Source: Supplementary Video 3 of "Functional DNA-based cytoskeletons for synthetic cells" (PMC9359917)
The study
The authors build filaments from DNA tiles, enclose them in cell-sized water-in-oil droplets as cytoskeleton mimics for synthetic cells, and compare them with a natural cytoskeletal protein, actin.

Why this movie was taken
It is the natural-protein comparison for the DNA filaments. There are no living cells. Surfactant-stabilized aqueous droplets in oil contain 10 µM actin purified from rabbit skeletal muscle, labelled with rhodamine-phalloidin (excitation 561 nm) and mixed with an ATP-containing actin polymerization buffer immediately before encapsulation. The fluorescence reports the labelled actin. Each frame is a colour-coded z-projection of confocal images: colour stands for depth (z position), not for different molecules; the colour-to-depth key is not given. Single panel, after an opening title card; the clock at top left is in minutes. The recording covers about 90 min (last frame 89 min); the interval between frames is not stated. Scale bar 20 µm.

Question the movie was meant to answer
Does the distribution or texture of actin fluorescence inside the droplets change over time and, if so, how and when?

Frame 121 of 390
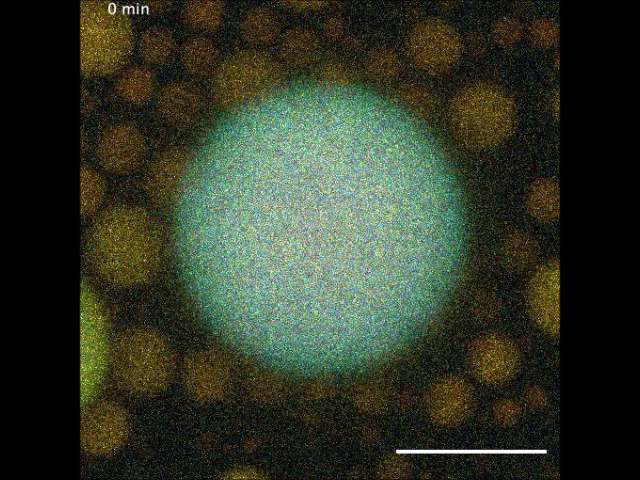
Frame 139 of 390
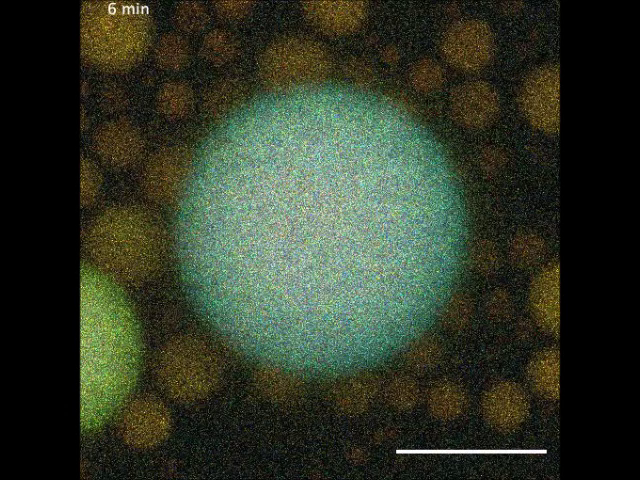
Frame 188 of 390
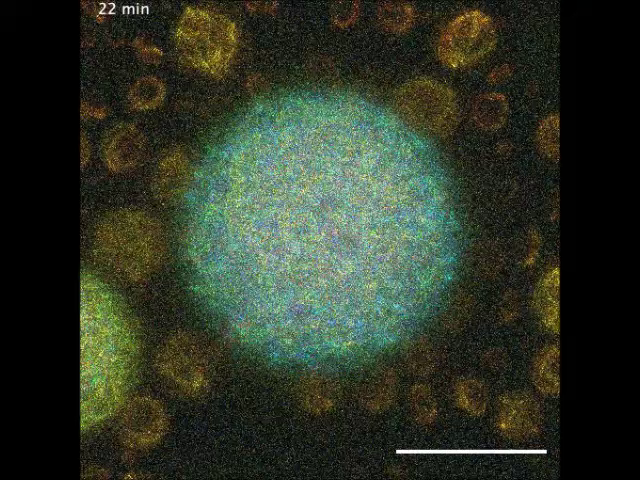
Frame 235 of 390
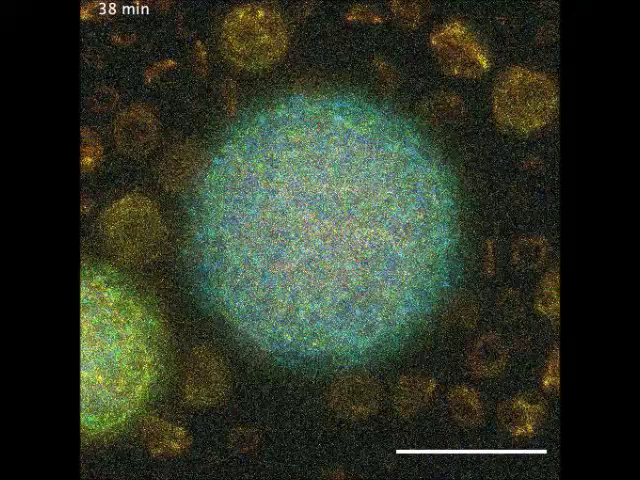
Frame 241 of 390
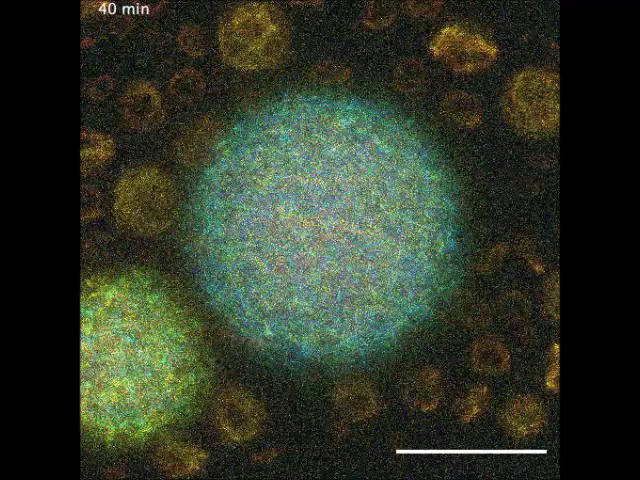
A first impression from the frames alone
The actin outline narrows as texture appears, then stays nearly constant. Seen: the central fluorescent outline is steady through 11 min, becomes several per cent narrower over about 13 to 22 min as mottling and a ragged edge appear, and then changes little to 89 min. Inference: continuous evaporation should not stop when reorganization ends, so this step fits a network pulling inward from the wall, leaving a thin actin-poor layer. Spontaneous contraction without myosin would be notable; bundling attraction or filament exclusion from the wall could drive it. Known: only actin is labelled, so the true water-oil boundary is invisible.

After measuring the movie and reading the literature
Actin outline narrows as texture appears
In the one large oil-enclosed actin droplet that could be measured, the glowing outline changed little for about 10 minutes, then shrank by about 3% as filaments appeared and by about 5-6% in all by 45 minutes; whether the actin left the droplet wall or the droplet itself shrank was not tested, because the wall cannot be seen.

The test that would decide this finding cannot be run: only actin is labelled, so the droplet wall is invisible, and there is no second actin movie.

What is seen. A large aqueous droplet of labelled actin sits in oil among small ones, with about one time point a minute. In the sector free of neighbours its half-maximum radius changed little for 10 min, fell from 140.3 to 135.7 px by 18-24 min, and reached 132.4 px by 40-48 min, against early scatter of 0.44 px. A delayed exponential starting near 10 min fits better than one without delay. So the onset reported by the first reader is right in this 1 of 1 droplet, but the outline is not nearly constant after 22 min: about 42% of the loss comes later, up to about 43 min. Rim texture starts to rise at 11-14 min. All 8 sectors moved inward, green and blue contours moved together, and brightness was steady during the step, so bleaching is unlikely. A full-circle fit shows a smoother fall.

Is the actin leaving the wall? Some facts favour it. During the step the profile changed shape more than at the control time. One small droplet followed through the change went from a disc to a ragged body with a shorter short axis; another, followed later, kept its long axis for 37 min while its short axis swung between 41 and 65 px, like a tumbling ring. In Video 2, DNA filaments gather inward while the visible wall stays within 1 px, and the Video 5 outline is constant; these are other preparations, not controls for this droplet.

Other facts count against it. The faint foot moved about 3.5 px, nearly as far as the half-maximum. At 28-34 min a simple rescaling fits the whole sector well. Depth colour drifted during the onset, and the channels diverged after 70 min. Methods suggest much methanol in the mix, whose loss could shrink a droplet and then stop. I put actin redistribution at about 55%, volume loss at 25%, focus drift at 15%. The cause, including any pulling force, is untested.

The paper measures only a central circle, and Fig. 3c shows a polygonal edge without comment. Motor-free contraction by magnesium and ring formation in small chambers are published. What may be new is only the setting: a droplet with no added crosslinker and fixed salt.

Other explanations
1. Droplet volume loss (water or methanol), about 25%. FOR: 5.6% in radius is only about 16% in volume; the foot moves too; later whole-sector profile fits a rescaling; Methods list 13 µl methanol-dissolved rhodamine-phalloidin in about 56 µl, and solvent loss could saturate, so the first reader's argument that evaporation should not stop is weak. AGAINST: delayed onset tied to texture; one small droplet's long axis constant for 37 min (after the step only); 2 of 2 sister droplets constant in size.
2. Focus or stage drift in the z-projection, about 15%. FOR: small-droplet red/green ratio falls from 1.22 to 1.15 by 14 min, overlapping the onset, rises to about 1.2 and falls again near 40 min; the projected centre moves about 3 px; blue and green diverge after 70 min. AGAINST: radius falls steadily while the colour reverses; blue and green contours shrink alike through the step.
3. Edge roughness, haze or threshold, about 5%. Raggedness widens the profile, but should push low contours outward; they move inward.
4. Contraction by contaminating myosin: possible in a muscle preparation, untested, a possible force within the main explanation.

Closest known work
Nearest opened: PMC8341456. Myosin-free actin networks contract in bulk, to 28% of initial width, as Mg2+ is raised from 2 to 20 mM, noticeably from about 12 mM. Same: contraction without added motor. Differs: open flow chamber, imposed Mg2+ rise, far larger effect; here the recipe gives about 4 mM Mg2+ by my estimate, unchanged. 
PMC4364982 (opened): confined actin bundled by 50 mM Mg2+, PEG or filamin coarsens, builds internal stress, and forms closed rings in 5 µm chambers. Same: motor-free coarsening, rings in small confinement. Differs: flat solid chambers, added bundler, preformed filaments.
PMC5187503 (opened): bundling model, no droplets. PMC13639344 (opened): its references name Hase and Yoshikawa 2006 on actin in cell-sized water droplets, a strong lead I could not open. PMC8319318, PMC13039813: abstracts only.
Left as possibly new: the oil-droplet setting with no added crosslinker and fixed salt, and a 0.5-0.8 µm inward shift timed to texture, in one droplet.

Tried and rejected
Automatic segmentation of all small droplets: first run crashed with no objects; second called many early, visibly round droplets elongated (42% above aspect 1.5 at 1-5 min), so it failed its control; two single-droplet tracks replaced it, and no population count of rings is claimed. Full-circle half-maximum fit: bumpy, with a small rise at 12-15 min, because of neighbours and the ragged edge; its 30% contour fell smoothly from 138 to 133 px, with less of a step. Red contours too noisy (SD 2-3 px). Fluorescence mass balance not attempted, since bleaching would prevent it separating shrinkage from retraction. Call budget was nearly used, so no further tests were run on this revision.

